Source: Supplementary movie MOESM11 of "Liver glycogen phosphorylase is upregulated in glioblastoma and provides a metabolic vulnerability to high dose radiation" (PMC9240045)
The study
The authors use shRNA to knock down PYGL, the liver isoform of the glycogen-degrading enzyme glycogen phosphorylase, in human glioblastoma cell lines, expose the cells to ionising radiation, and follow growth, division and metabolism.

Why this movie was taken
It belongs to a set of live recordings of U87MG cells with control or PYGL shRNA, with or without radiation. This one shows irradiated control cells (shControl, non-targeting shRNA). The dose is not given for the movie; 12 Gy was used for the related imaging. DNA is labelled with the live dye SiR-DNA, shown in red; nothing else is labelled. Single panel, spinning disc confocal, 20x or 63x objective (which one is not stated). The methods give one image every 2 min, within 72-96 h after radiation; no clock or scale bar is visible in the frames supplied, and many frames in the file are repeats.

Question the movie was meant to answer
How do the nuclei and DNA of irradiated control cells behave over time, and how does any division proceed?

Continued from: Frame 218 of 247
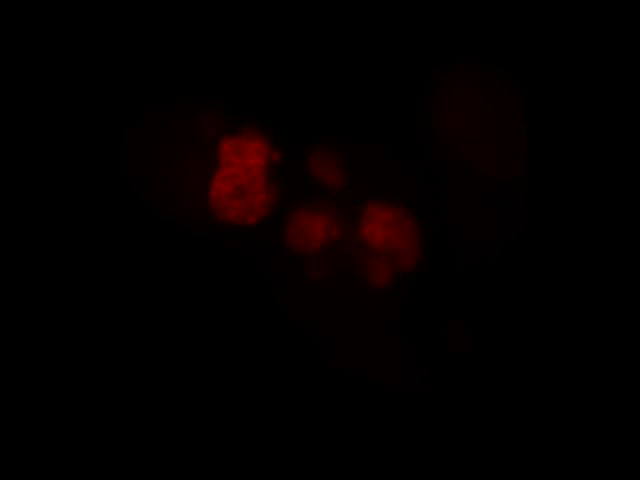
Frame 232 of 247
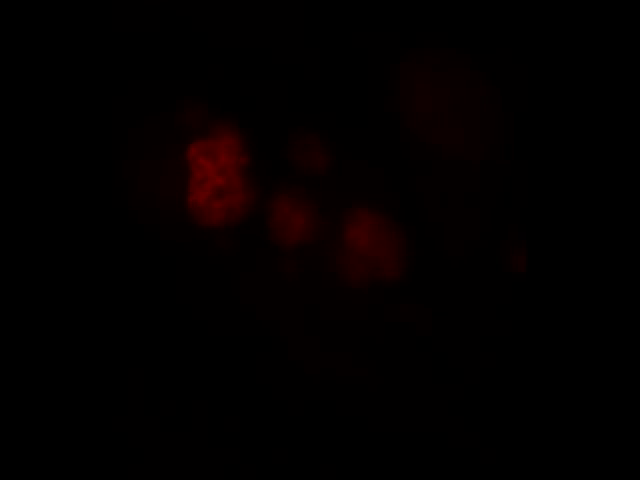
The daughters are continuing into early G1-like nuclei, with envelopes probably expanding by nuclear import and membrane addition as mitotic compaction relaxes. The former bar's nucleus shows this best: its waist fills in, its two lobes become one broad, blocky nucleus, and its chromatin opens into a coarser mesh with dark gaps, some perhaps re-forming nucleoli.

The side bead, which I called a likely separate micronucleus, now sits against this nucleus as a small bump. It may be a nuclear bud or a micronucleus pressed to the rim; DNA alone cannot show whether their envelopes are joined. The faint round body persists just outside the same nucleus, still a micronucleus candidate.

Near the neighbour, the larger nucleus and the small body it abutted now share one softer outline, which favours a single lobed nucleus or two in contact, though blur could hide a gap. The rounded clump and the fading companion remain apart, but thin, spread cytoplasmic haze continues around all of these bodies and no cleft returns between them, so they still look like contents of one multinucleate cell. The chromatin remains unequally partitioned. Falling brightness partly reflects focus.

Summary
Mitosis condenses chromosomes, attaches them to spindle microtubules, separates sister chromatids once the checkpoint is satisfied, and rebuilds nuclei. Each image is held for six file frames, so one new image would be 2 min at the stated interval and the movie about 80 min.

One irradiated control cell had coarse, condensing chromatin in a notched nucleus at frame 1 and discrete prophase chromosomes by frame 8. Its chromosomes lost their smooth outline at frame 14 and gathered into a bent band by frame 26, which implies envelope breakdown. A nearly straight plate formed by frame 56.

The plate then turned and stayed ragged, with chromosomes jutting from its face (frames 74-134), and a second chromatin arm stood beside it at frames 158-164. An obliquely cut ring or extra arms of a multipolar plate could explain the ragged stage. The plate split into parallel sheets at frame 170, the cytoplasm drew into three lobes at frame 182, and three dense groups were clear at frame 188.

These groups fragmented into clumps (frame 194), then swelled and decondensed. The cleft between two of the lobes disappeared between frames 200 and 212, while the third stayed apart. By frame 232 there were several unequal nuclei, one finely mottled and others blurred. No interphase neighbour entered mitosis while in view; one left the field by frame 86.

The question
The movie answers the question partly. This irradiated control cell could enter mitosis, align most chromosomes and separate chromatids, but its division was slow and abnormal. From envelope breakdown to chromatid separation it took 26 images, about 52 min at 2 min each. One unirradiated and one irradiated control cell in companion movies each took 7 and divided in two. The long, unsettled metaphase led to three-way separation (frames 170-188), partial loss of one furrow (200-212), and unequal nuclei with probable micronuclei. No persistent chromatin bridge was visible; one faint strand near frame 200 was ambiguous.

A multipolar spindle is the likely mechanism, but it is inferred from DNA. Completed cytokinesis, DNA damage and true chromosome content were not shown. An irradiated PYGL-knockdown cell in the same set also furrowed into about three lobes, without forming a clear plate. With one cell per movie, neither radiation nor PYGL status can be credited with the outcome, and an irradiated control cell can divide normally. SiR-DNA can itself cause severe anaphase bridges and obstruct cytokinesis, although it left mitotic duration unchanged in four other human lines (PMC10509460).

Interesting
First, one cell made three chromosome groups after apparently forming a single plate. Extra centrosomes could have clustered temporarily, or poles could have split during the delay; mitotic delay fragments centrosomes in RPE1 cells (PMC5474744). I am fairly confident of three-way segregation, but not of its cause. Imaging centrin, pericentrin and tubulin from G2 onward would separate these.

Second, the plate rotated repeatedly while chromosomes jutted from it. Competing poles or unstable attachments might prolong checkpoint signalling. The movement and delay are clear, although focus drift distorts the plate's shape and the timing assumes equal intervals between movies; the checkpoint link is a guess. Mad1 or Mad2 reporters, tubulin imaging and brief MPS1 inhibition would test it.

Third, three lobes gave more than three chromatin bodies, and two lobes appeared to become one. Separate envelope assembly around scattered chromosomes, followed by furrow regression, could leave one multinucleate and one separate daughter. Unequal bodies and loss of the cleft are well supported; shared cytoplasm is probable but not proven. Z-stacks with membrane and lamin markers, then γH2AX, centromere and cGAS staining, would show whether the cells remained joined and whether micronuclei contain damaged fragments or ruptured.

